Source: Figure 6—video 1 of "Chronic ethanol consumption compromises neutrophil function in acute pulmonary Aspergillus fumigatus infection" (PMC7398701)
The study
The authors give male C57BL/6J mice ethanol in their drinking water for 12 weeks (5%, then 10%, then 20% v/v; controls get water) and compare their immune responses, including leukocyte behaviour in small blood vessels.

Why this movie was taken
It is one of four intravital recordings (control or ethanol-treated, each with vehicle or LPS). This one is a control mouse given vehicle (saline) and no LPS. Two hours after the injection, the cremaster muscle was exposed in the anaesthetised animal, and post-capillary venules were filmed (20x objective, video camera). Single greyscale panel; the methods mention no dye or fluorescent marker for this assay. The authors score rolling leukocytes (moving more slowly than erythrocytes in the same vessel) and adherent leukocytes (stationary on the vessel wall for at least 30 s). Frame interval, duration and scale are not given. Many frames in the file are repeats.

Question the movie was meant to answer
How do leukocytes behave in the venules of a control mouse without LPS, and how many, if any, roll along or stay attached to the vessel wall?

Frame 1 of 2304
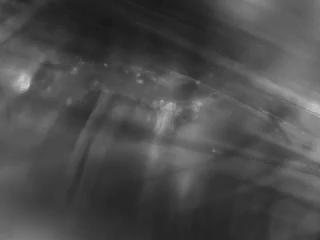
A post-capillary venule crosses the exposed cremaster as a pale, fairly uniform band of blood, with skeletal muscle fibres and connective tissue around it. At its wide end it seems to be fed by more than one vessel: a broad pale lane slants up to meet its lower border, as a joining branch would, while the thinner strands farther along look more like fibre edges. Nothing is labelled, so contrast comes only from how tissue and cells absorb and scatter light.

Venules like this are where leukocytes normally leave the blood. Erythrocytes push the larger white cells toward the endothelium, where selectins can catch them in brief bonds that make them roll, and chemokine-activated integrins binding ICAM-1 can then arrest them. LPS drives the endothelium to display more of these molecules; this water-drinking, saline-injected mouse gives the baseline. That baseline may not be zero, because in other mice surgical exposure of the cremaster alone mobilises stored P-selectin and starts rolling (PMC4396399).

At this moment the lumen looks open and is not packed with white cells. Small bright bodies along both walls, including round ones at the luminal edge of the bright cluster on the lower wall, could be leukocytes or perivascular cells; the streaked material below that cluster is probably extravascular. One frame cannot separate rolling from adhesion, or show flow, so the test is which bodies move and which stay put for 30 s.

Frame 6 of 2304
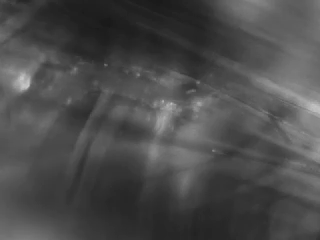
At least one cell-like body is probably being carried through the venule, the first hint of flow here. A bright body just inside the upper wall has gone, and a short, slanted, elongated one now lies farther along, over the dark patch near the narrowing end of the vessel. They may be the same leukocyte carried downstream, or one cell leaving as another arrives; with no intermediate position, neither identity nor flow direction is settled. The elongated shape could be motion blur, which would suit a cell in the stream better than a slow roller tethered by selectins, but erythrocyte speed is not resolvable for comparison.

The body beside the vanished one, other small points along the walls, and the clusters by the lower border hold position. That fits adherent leukocytes or fixed perivascular tissue, but this interval, of unknown length and containing repeated frames, cannot establish the 30 s needed to call adhesion.

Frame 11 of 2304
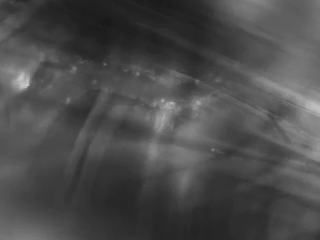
The blood stream has probably carried the elongated cell out of the narrowing end of the venule. That cell is gone from the dark patch, and a fainter, blurred pair of spots now lies farther out, just past the line taken as the upper wall and roughly along the cell's long axis. If these are the same cell, its successive positions suggest flow toward and beyond the narrowing end, and the vessel probably continues under that line. The loss happens in a single step, which suits a free-flowing leukocyte better than a slow selectin-tethered roller, though a second cell or tissue at another depth could also explain the spots.

At the lower wall a much slower movement may be starting. Once the shared jolt of the muscle is allowed for, the points along the upper wall stay fixed, but the round bodies at the luminal edge of the lower-wall cluster have edged a fraction of a cell width toward the narrowing end since the start. That is the direction of the probable flow and would fit leukocytes rolling slowly, although so small a step cannot yet exclude local deformation of the tissue. The points that do not move remain candidates for adherent leukocytes, with the 30 s test still unmet.

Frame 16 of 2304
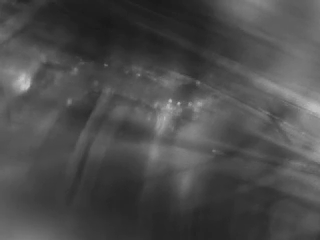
A few leukocytes are now clearly moving along the lower wall of the venule and are probably rolling. Small round bodies that were bunched at the wall have become a loose row, and at least two have advanced toward the narrowing end, well beyond the slight shared drift of the muscle. They move in short, successive and unequal steps, as expected if P-selectin bonds with PSGL-1 repeatedly form and break under shear, though the bonds are not visible. A third body now stands in the gap downstream, either released from the bunch or newly in focus. The streaked material beneath the row stays put and is probably perivascular.

The faint spots beyond the upper wall have gone, which fits cells in transit. Points along the upper wall hold position, but 30 s adhesion remains unproven. Erythrocyte speed is still unresolved, so rolling is probable rather than scored. Since no LPS was given, surgical exposure could explain it.

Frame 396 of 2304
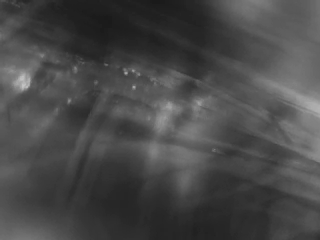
The venule is carrying more rolling leukocytes than at the start, and they now gather along the upper wall. The lower-wall row rolled off toward the narrowing end early in this interval. From about frame 200 a loose train of cells then came in from upstream along the upper wall, so the group there was largely delivered by rolling. Other cells entered by a broad branch that meets the venule at its lower wall and rolled from it into the main vessel, which shows that the vessel is fed by converging branches, as a venule should be.

At this moment about eight small bodies can be followed in the main vessel, all heading toward the narrowing end. Those in the upper-wall group creep, while a round cell apparently in mid-lumen moves roughly two to four times as fast. A cell truly in midstream should be swept off, so it is probably rolling on the near or far wall. The creeping cells may be held by more selectin bonds or meet weaker shear; neither is visible. Only a few points among them, present since the start, do not advance at all.

Thirty-second adhesion remains unproven, but baseline rolling without LPS now looks likely.

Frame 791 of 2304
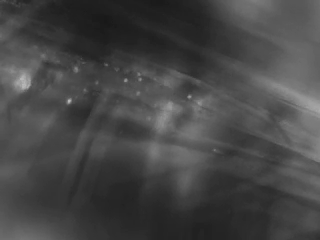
Rolling traffic through this venule has been at its densest so far, still without LPS. Between about frames 500 and 700 roughly a dozen moving bodies could be followed at once in the venule and its branches, and the loosening of the upper-wall group shows that most cells gathered there were in slow transit rather than firmly arrested. At least four round cells now advance toward the narrowing end relative to fixed tissue. One by the upper wall creeps, while another that looks deeper in the lumen covers about three times the distance. A well-separated cell farther downstream is also moving steadily. Such different speeds probably reflect differing selectin bond numbers and local shear, though neither is visible.

The branch at the lower wall supplies part of this traffic. Cells roll along it to the bright fixed body at its edge, which has become brighter as they reached it, and some leave downstream: one has just separated from it, jumped forward, then slowed, as a cell would on losing and regaining tethers. Leukocytes may therefore pause there, though a change of focus contributes to the brightening.

Several small points, including one by the upper-wall group, occupy the same places as before. They are the best candidates for adherent leukocytes, but could be perivascular cells, and without a time scale the 30 s criterion cannot be applied.

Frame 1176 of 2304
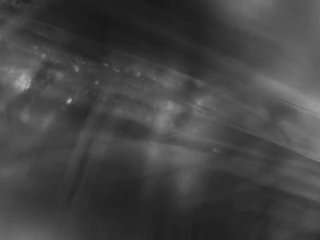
Leukocyte traffic in the venule has thinned but not stopped. The round cells that were advancing through the lumen, including the well-separated one downstream and the small one near the lower wall, have all left, which confirms that they were in transit rather than firmly arrested. Fewer have replaced them: about three moving bodies can be followed in the main vessel now, against up to eight or nine at the last stop. The tissue was in softer focus for part of the interval, so some faint cells were probably missed and the fall may be somewhat exaggerated.

Those still moving all head toward the narrowing end. A small body at the upper wall edges along relative to its neighbours, and two faint ones creep farther downstream. In the lower branch, broad soft bodies, probably leukocytes a little out of focus, continue to advance toward the junction. Supply therefore continues while fewer cells are held along the main vessel; whether fewer arrive or the endothelium holds them more briefly cannot be told.

Several points along the upper wall, one within the band and the bright body at the lower wall keep their earlier places. Such persistence strengthens them as candidates for adhesion, but perivascular cells would look the same, and without a time scale none can be scored.

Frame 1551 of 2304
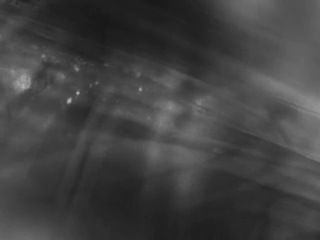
Leukocytes are again easy to see rolling in this venule, as low-level traffic that had dwindled rather than ceased picks up. Traffic in the main vessel reached its thinnest around frame 1250; soon afterwards a group of cells came down the lower branch and rolled on toward the junction. At least three small cells now move relative to fixed points. One in the band advances steadily toward the narrowing end. A second emerges from the bright body at the lower wall, first edging away and then moving ahead faster, as a roller might when tethers give way. A third creeps toward the persistent point within the band.

The last two lie along the same oblique line because this is where the lower branch opens into the main venule: cells have been rolling in along it throughout the interval, close to its edge. Such a file need not mean a specially sticky strip of endothelium; inflow hugging the wall at the junction would produce it. The bright body sits on that route, so rollers may pass over it or pause there. It persists and may be adherent or perivascular.

Most upper-wall points also persist, though one has disappeared, so it was probably a transient cell rather than a firmly adherent one. Adhesion still cannot be scored.

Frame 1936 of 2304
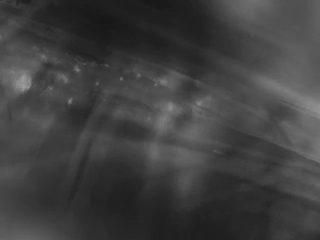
Low-level leukocyte rolling continues, but a new set of cells has replaced the three moving earlier. All three have left. More cells followed them out of the lower branch during the interval, but its junction with the main vessel is quiet at this moment, so supply through that branch comes in groups.

Two different small cells now travel through the upper part of the band. Both advance steadily toward the narrowing end relative to fixed neighbours, and the one downstream goes about one and a half times as far. Neither shows an obvious stop or jump, which fits selectin tethers being replaced about as fast as they break; small differences in bonding or shear could explain the gap in speed.

Slower cells move as well. A small body near the large bright cluster upstream is creeping toward the main vessel, and another, beside the bright patch at the upper wall, edges on downstream. Both are probably slow rollers, so a cell that looks fixed over a few frames need not be adherent.

The point within the band, several upper-wall points and the lower-wall body have outlasted another turnover of rollers. That body is fainter and narrower, perhaps because an overlapping cell left or focus shifted. None can be scored as adherent.

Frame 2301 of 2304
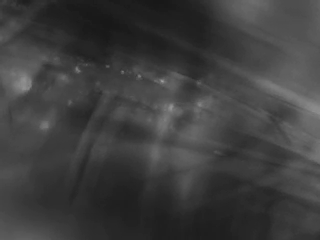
Leukocytes are still travelling through the venule at very different speeds, now with a clearer contrast between free flow and rolling. A streak-like body just inside the upper wall is next seen far downstream and then is gone, so it is probably one cell carried in the stream. Meanwhile, a round cell at the upper wall creeps the same way relative to fixed neighbours, and a fainter one near the lower wall advances several times faster than that before fading. Both are far slower than the streak, as expected if selectin bonds restrain them, and this strengthens the flow direction.

The two earlier rollers have left. A broad, soft body in the lower branch is also moving: over about the last hundred frames it has crept a few cell widths along the branch toward the junction. It is probably a leukocyte, or two close together, rolling slowly out of the focal plane inside the branch, so it is not evidence of emigration.

Several upper-wall points and the now fainter lower-wall body persist, remaining adhesion candidates.

Overall, this control venule supports low-level, continually changing rolling without LPS; firm adhesion remains unscorable.

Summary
Post-capillary venules are where circulating leukocytes touch endothelium. In other work, brief selectin bonds make them roll and activated integrins can arrest them; neither molecule is visible here. This venule gathers converging branches, including a broad one joining its lower wall, and nearly all followed movement runs from them toward the narrowing end. Blood probably carried one or two free cells through between frames 1 and 11, while the first probable rollers crept along the lower wall. A train of cells then reached the upper wall from about frame 200, and traffic peaked around frames 500 to 700, with roughly a dozen moving bodies at once. It thinned by frame 1176 without stopping, was lowest in the main vessel around frame 1250, and picked up as more cells came down the lower branch. New rollers kept replacing old ones to the end, when a streak-like, probably free-flowing cell outpaced them. Several wall points persisted throughout. The kymograph supplied crosses tissue beside the venule, so it shows modest tissue movement and dimming, not rolling. Elapsed times are unknown.

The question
The movie answers partly. Without LPS, leukocytes in this venule probably roll almost continuously in changing numbers: on average about eight moving bodies in the main vessel at the busiest (frames 500 to 600) and one or two at the quietest (near frame 1250). A typical one needs about 15 frames to advance one cell width. Frames 396, 791, 1551, 1936 and 2301 show this best. Few cells, if any, adhere firmly: several wall points persist, but they could be perivascular, and without a time scale the 30 s test cannot be applied. If the regular tissue jolt, at least 165 in the file, is breathing, the file probably lasts a minute or so and those points would pass 30 s; that is a guess. Some rolling and adhesion is normal in unstimulated, surgically exposed cremaster venules of other mice (PMC2217554). Erythrocyte speed is unresolved, so rolling is not strictly scored; streak-like cells give the only internal speed contrast. One venule cannot represent the group or show an ethanol or LPS effect.

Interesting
1. Rolling waxed and waned, from the peak near frames 500 to 700 to the low near frame 1250. Leukocyte delivery or local shear may fluctuate. I am confident in the turnover, less in the depth of the low, because focus softened beforehand. Continuous timed recording with labelled leukocytes and flow measurement would test it; P-selectin blockade would show whether surgical exposure drives the rolling.

2. Rollers from the lower branch enter along its edge and pass a bright fixed body, which brightened as cells reached it between about frames 600 and 960 and later faded. Leukocytes may pause where the branches join, because flow slows or the endothelium is stickier there. The inflow is fairly sure, the pausing less so, because focus also changed. Tracking labelled cells while imaging flow, endothelial junctions and P-selectin would separate these.

3. Several wall points, including that body, kept their places from frame 1 to frame 2301 while rollers passed. They may be perivascular macrophages or mast cells, or adherent leukocytes. Persistence is sure; identity is not. Three-dimensional imaging with leukocyte, macrophage, mast-cell and endothelial markers would place them inside or outside the lumen.

